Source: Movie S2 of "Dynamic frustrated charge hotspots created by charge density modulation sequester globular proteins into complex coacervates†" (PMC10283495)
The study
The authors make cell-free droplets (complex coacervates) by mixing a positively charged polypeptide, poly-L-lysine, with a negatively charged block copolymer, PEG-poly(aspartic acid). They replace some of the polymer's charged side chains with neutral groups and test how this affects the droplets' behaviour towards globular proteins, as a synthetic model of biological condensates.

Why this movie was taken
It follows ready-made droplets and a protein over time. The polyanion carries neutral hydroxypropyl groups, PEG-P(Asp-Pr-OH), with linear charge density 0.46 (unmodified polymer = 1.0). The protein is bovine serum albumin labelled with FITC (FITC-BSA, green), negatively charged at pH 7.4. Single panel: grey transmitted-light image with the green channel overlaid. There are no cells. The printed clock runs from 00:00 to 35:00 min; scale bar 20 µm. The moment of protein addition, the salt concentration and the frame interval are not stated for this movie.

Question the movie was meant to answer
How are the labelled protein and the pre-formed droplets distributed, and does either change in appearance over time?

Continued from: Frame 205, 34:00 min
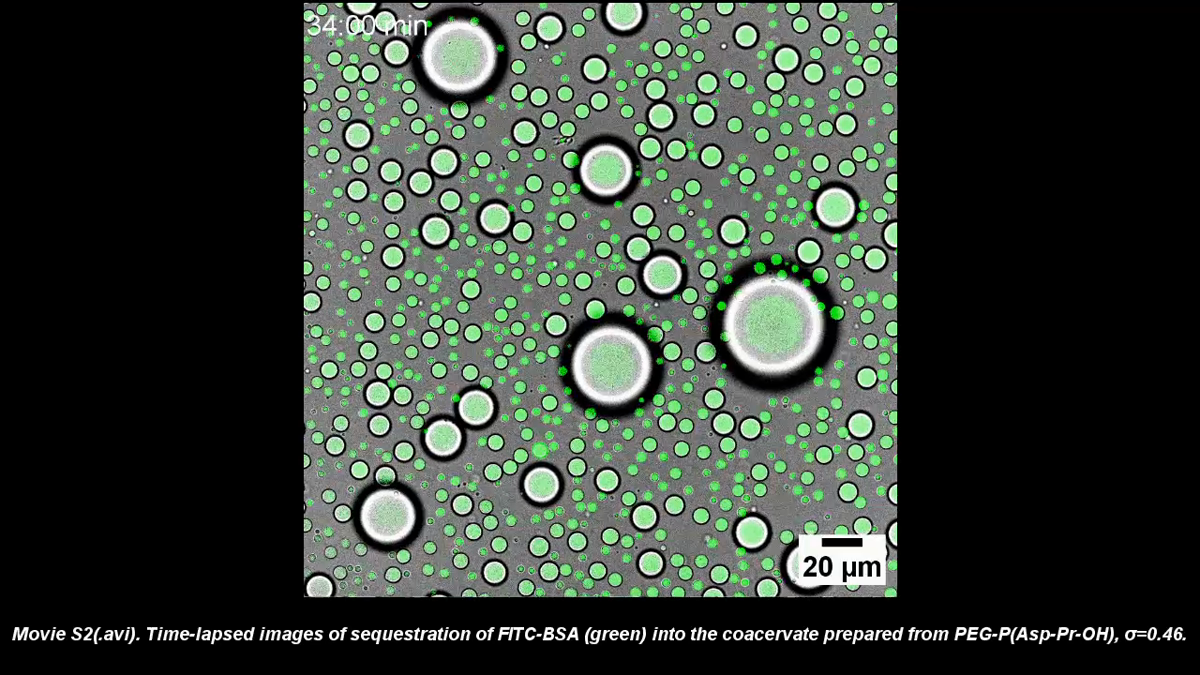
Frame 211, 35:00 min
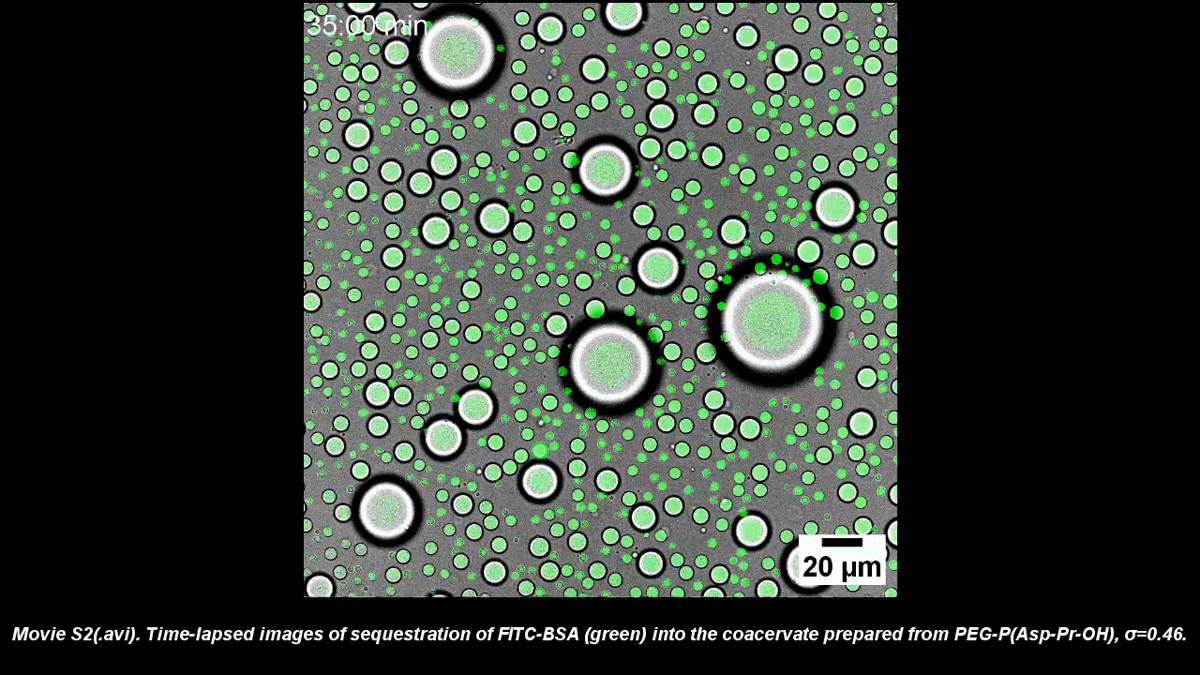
The coacervate is still a liquid while fully loaded with FITC-BSA, and its droplets are still coarsening by fusion. The mid-sized droplet between the central and largest ones absorbs its smaller touching neighbour between 34:20 and 34:40. One round, slightly larger droplet remains, its centre shifted toward the lost partner and its label even, so the outline relaxes within about 20 s. The large lower-left droplet also seems to take in the small one at its upper edge by 35:00, a route that could add a little protein to this weakly loaded droplet. The lower-left pair stays separate, so film drainage probably still sets the timing.

Protein loading shows no clear further rise, and the solution remains visibly unlabelled. Over the whole movie, BSA moves from undetectable to concentrated in the droplets, without dissolving or gelling them. Attraction to lysines, helped by the looser, partly neutral network, is a plausible cause, but this movie alone cannot test it.

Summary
Poly-L-lysine and partly neutralised PEG-P(Asp-Pr-OH) form a polymer-rich liquid that coexists with a dilute solution. From 00:00 to about 11:00, the droplets relax without detectable protein: touching droplets fuse and round up (01:00–01:20, about 07:40), more small droplets appear, probably by settling, and trapped vacuoles clear, slowest in the largest droplet. FITC-BSA first shows at 12:00 in a small, already loaded droplet, probably settling from above; it fuses with an unlabelled resident by 12:20, and the label spreads through the product by 15:40. Similar handovers follow (14:00–14:20, 16:20–17:00, 22:20–22:40). From about 18:00 many resident droplets gain weak label without visible fusion, upper right first, suggesting that dissolved BSA arrives as a gradient and partitions into them. Small and mid-sized droplets brighten through 24:20 and reach a visible plateau by about 30:00, close to the display maximum. Large ones follow by 31:20, though their bright refraction may hide earlier uptake. Loaded droplets still fuse (28:00–29:00, 31:40–32:00, 34:20–34:40), so the coacervate stays liquid while concentrating BSA. Binding to free lysines is plausible but untested here.

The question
The movie answers the distribution question clearly, but only qualitatively. FITC-BSA ends concentrated inside nearly all droplets, while the solution shows no visible label. No label is detectable at 00:00 or 11:00; at 20:20 a few droplets are bright and many weak; at 31:20 and 35:00 label is nearly universal. The droplets lose vacuoles and occasionally fuse, but do not visibly dissolve or gel. Clearing and fusion began before detectable protein, so they cannot be attributed to it. Focus shifts explain some rim and brightness changes, and the display ceiling means the plateau need not be equilibrium. Partition coefficient, uptake rate and the effect of charge density remain unanswered without calibrated intensities, an addition time or comparison polymers.

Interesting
1. *Unequal early loading.* At 20:20 strongly labelled droplets sit among dim ones; by 31:20 they barely stand out. They probably loaded higher in the sample, nearer the protein source, then settled, while residents caught up from solution. The heterogeneity is clear; because the bright droplets stay near the display maximum, release from them cannot be judged. Mix separately loaded two-colour droplets and use whole-droplet FRAP.

2. *Slow spread inside a droplet.* After the fusion at 12:20, the label's edge needed about 200 s to cross the remaining 6 µm, an effective diffusivity of order 0.1 µm²/s. Diffusion in other polylysine coacervates is about 1.7–5.7 µm²/s (PMC8580480). Binding or crowding could slow BSA. Slow spread recurs after the 17:00 fusion, so it looks real, but the clipped display makes the value rough. Test with partial-droplet FRAP across salt and charge densities.

3. *Delayed fusion.* The pair above the central droplet stayed separate until after 28:00, then was round by 29:00, while the lower-left pair never merged. PEG chains may slow film drainage; BSA may or may not help. The delay is clear, its cause a guess. Vary PEG length and time many contacts with and without BSA.

